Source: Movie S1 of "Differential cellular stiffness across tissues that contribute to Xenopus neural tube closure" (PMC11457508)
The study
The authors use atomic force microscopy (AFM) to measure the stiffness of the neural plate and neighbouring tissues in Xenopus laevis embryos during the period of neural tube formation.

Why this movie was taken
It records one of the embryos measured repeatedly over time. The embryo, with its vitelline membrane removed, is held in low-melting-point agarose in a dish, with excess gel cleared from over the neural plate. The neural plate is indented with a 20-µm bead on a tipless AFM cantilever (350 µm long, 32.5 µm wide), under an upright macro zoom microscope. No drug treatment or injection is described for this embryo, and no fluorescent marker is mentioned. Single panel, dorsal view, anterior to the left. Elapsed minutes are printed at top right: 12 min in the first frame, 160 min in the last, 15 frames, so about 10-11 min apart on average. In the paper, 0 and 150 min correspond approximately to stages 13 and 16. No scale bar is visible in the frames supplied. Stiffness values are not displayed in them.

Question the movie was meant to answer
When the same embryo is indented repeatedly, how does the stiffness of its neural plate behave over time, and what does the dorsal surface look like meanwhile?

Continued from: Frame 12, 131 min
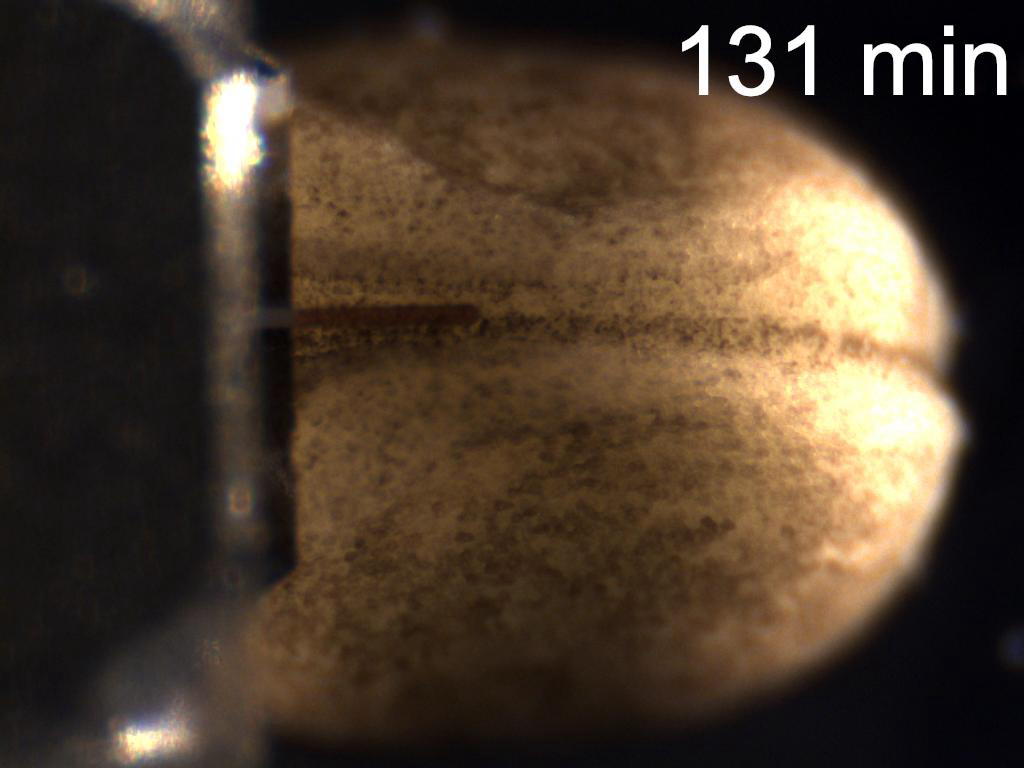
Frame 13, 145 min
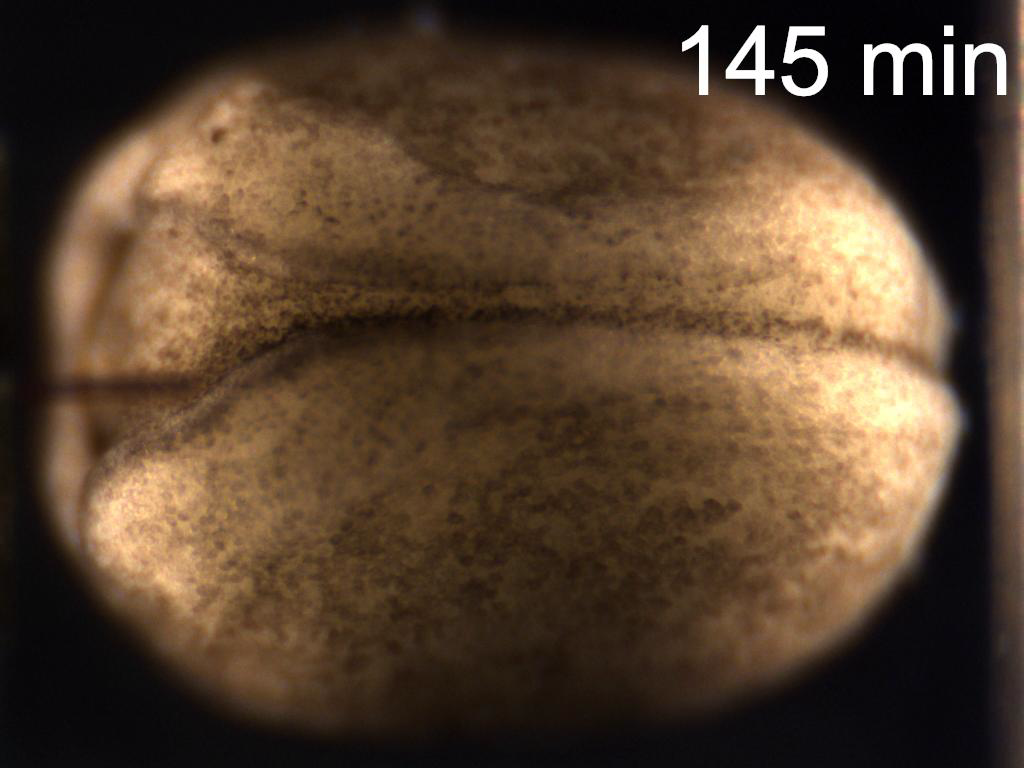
The neural folds of this embryo are rising and closing in on the plate, clearest where trunk meets brain. Since 131 min the pigmented rows bounding the anterior trunk plate have drawn together, and pigmented cells flanking the trunk are about 18% closer to each other (roughly 175 to 145 µm). One flank seems to do nearly all the moving, but the midline row shifts the same way, so the embryo has probably rolled; measured from the midline row, both flanks close in by similar amounts.

The midline has lengthened by less than 2%, so folding now appears to account for more of the narrowing than extension does. In other *Xenopus* embryos apical constriction acts throughout the plate in this later phase, and the epidermis follows passively (PMC9340557); only surface movement is visible here.

The keyhole-shaped anterior plate remains open but is narrowing faster than before. One fold has a distinct crest above a dark inner slope. It now meets the pigmented midline row in the anterior trunk, hiding the half of the plate that still separated them at 131 min.

The bead is back over the anterior plate, now near that fold, so its resistance may include curved tissue. The mid-plate test site shows no lasting dent.

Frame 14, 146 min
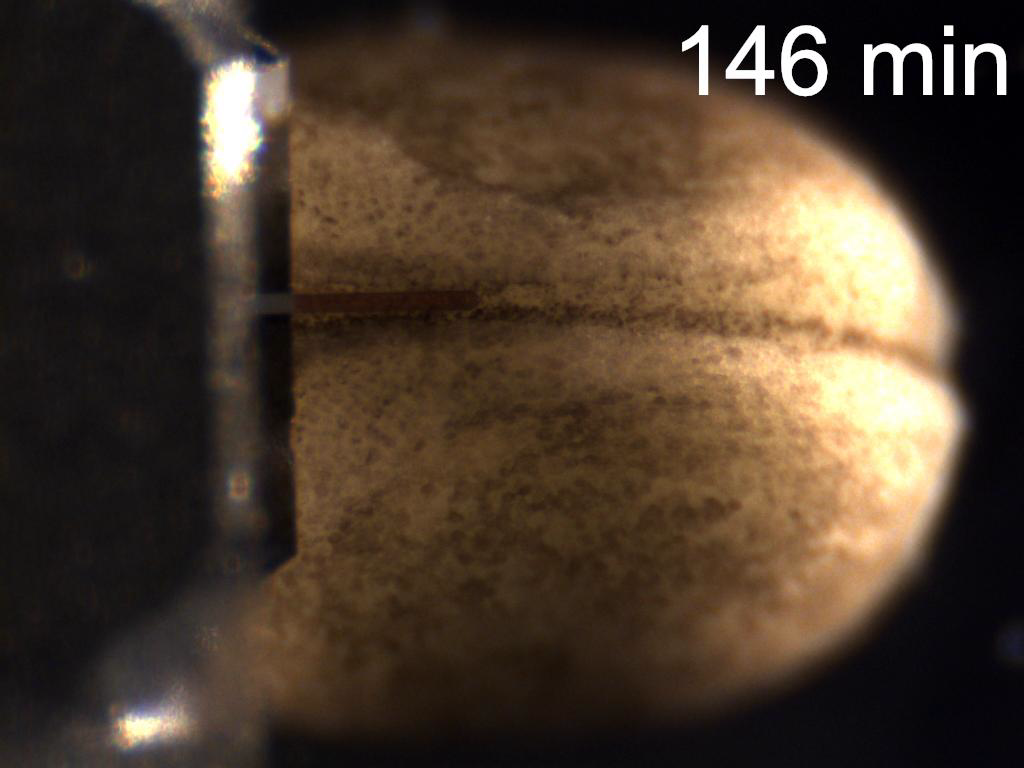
The neural folds and plate do not measurably change shape in this minute. The pigmented rows bounding the trunk plate, the epidermal cells beside them and the posterior notch all hold position, so the fold movement seen by 145 min is still a slow process. The dark slope along one side of the trunk plate persists under the holder's altered lighting, which supports a real fold flank there. The open anterior plate is hidden.

The bead has returned to about halfway along the trunk, over the narrow pale strip between the plate's pigmented border on one side and the dark midline row, which now lies against the opposite fold. Judged against the 32.5 µm cantilever, these two rows are only about 45 µm apart, with roughly 30 µm of pale surface between them, little more than the bead's own 20 µm. The resistance there may therefore include the flanking folds and compacted deep tissue as well as the surface cortex. Nearby cells show no puckering or wound, and this site pairs with the anterior test a minute earlier.

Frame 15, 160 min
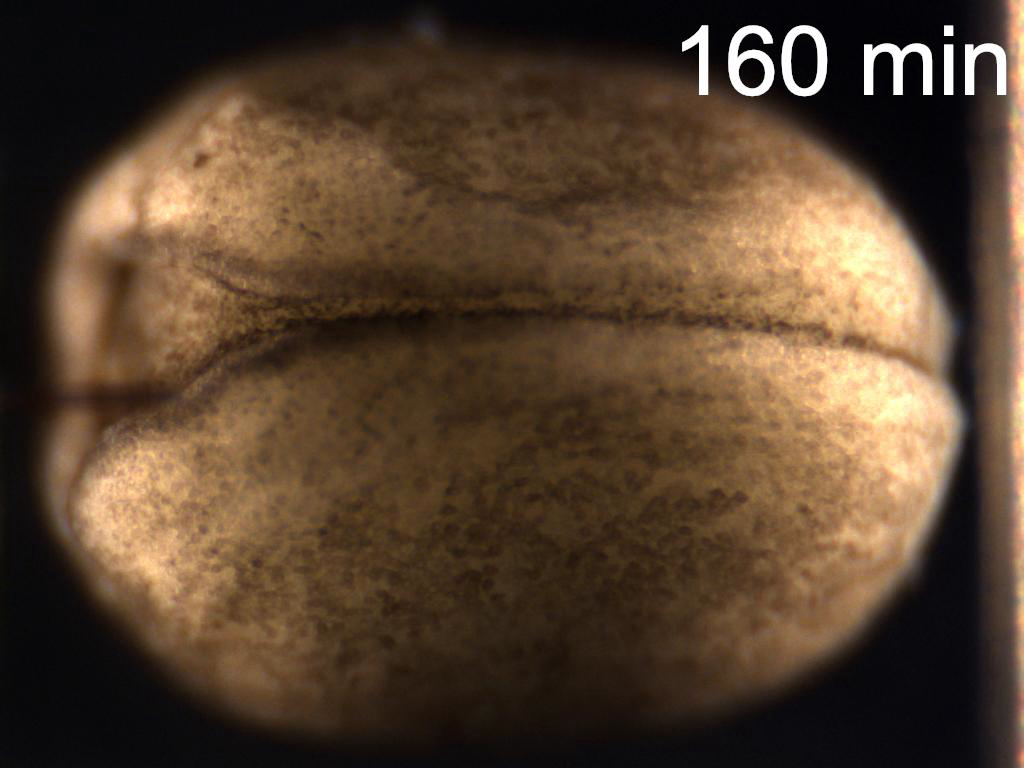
The neural folds have nearly met along the trunk, so this embryo is now close to closing its tube there, at or slightly past stage 16. Since 146 min the two dark rows at mid-trunk have gone from about 45 to 35 µm apart, and the pale strip between them has narrowed from roughly 30 to 20 µm. Pigmented epidermal cells farther out have also moved inward, by about 10-16 µm on each flank, while the posterior notch barely moved. Both sides are therefore closing together, and the skin follows the folds. The midline lengthened by only about 1%, so bending now seems to contribute more than extension. Apical constriction at this late phase is the likely cause from other *Xenopus* work (PMC9340557), though neither cell shape nor force is visible here.

The anterior plate is still open, flaring into a funnel between two distinct folds, but its sides are approaching faster than at any earlier time. Closure is thus ahead in the trunk and behind in the brain region.

The bead is over the anterior plate beside one fold, so it may load curved tissue. The mid-trunk site tested at 146 min shows no wound: repeated indentation has not blocked folding. Whether the plate stiffened needs the force curves.

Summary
The neural plate becomes a tube when deep cells converge and the sheet bends at its edges. In other *Xenopus* work, convergent extension of the posterior plate comes first, apical constriction follows throughout the plate, and the epidermis is drawn in passively, although a push has also been proposed (PMC9340557). This unlabelled movie shows only the surface, tracked by maternal pigment.

At 12 min the plate was broad and nearly flat. From then on it narrowed without pause: pigmented cells flanking the trunk were about 410 µm apart at 12 min, 280 at 84, 215 at 114, 145 at 145 and 120 at 160 min. Meanwhile the trunk midline lengthened by nearly 30%, most of it before 116 min, and by 84 min the anterior plate had moved forward. The embryo also rolled slightly, which made one flank seem to lead. Shaded anterior furrows suggested folds at 84-100 min, a fold slope bounded the plate by 114 min and a crest was distinct by 145 min. At 160 min the trunk folds almost touched, while the anterior plate was still open but closing fast. Pairs of frames one or two minutes apart showed no clear change, so shaping was gradual. No wound was visible.

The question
The movie answers this partly. It does not show how stiffness behaves: no force or indentation values appear, and a narrower plate need not be a stiffer one. It does show the sampling, with the bead over the anterior plate at 12, 43, 84, 100, 114, 129, 145 and 160 min and about halfway along at 57, 70, 86, 101, 116, 131 and 146 min. The surface answer is clear: a flat plate converges, extends, acquires folds and nearly closes in the trunk. Midline cells near the halfway site slid forward about 50 µm between 57 and 146 min, so later tests sample somewhat different cells. Late readings may also include curved or folded tissue, so any measured rise could partly reflect geometry.

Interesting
1. The trunk folds nearly meet while the brain plate remains open (160 min), yet the sides of the brain plate approach faster in each interval from 100 to 160 min. I am confident of the pattern in this embryo, not its cause; late apical constriction is a good candidate. Membrane-labelled embryos and unindented siblings would test it, and exclude an effect of probing.

2. Lengthening slows late (131-160 min) while trunk narrowing continues. This suggests a handover from convergent extension to bending. My confidence is moderate, because the folds partly hide the midline by then. Three-dimensional imaging, and blocking planar cell polarity or contractility separately, would test it.

3. A sharp line on one flank lies more than 100 µm lateral to the plate's border at 100 min and remains lateral to the folds at 160 min, so it is probably not the neural fold. It could be an epidermal boundary, underlying mesoderm relief or the rim of the gel; my confidence in any one is low. Optical sections, epidermal markers and imaging after gel removal would distinguish them.

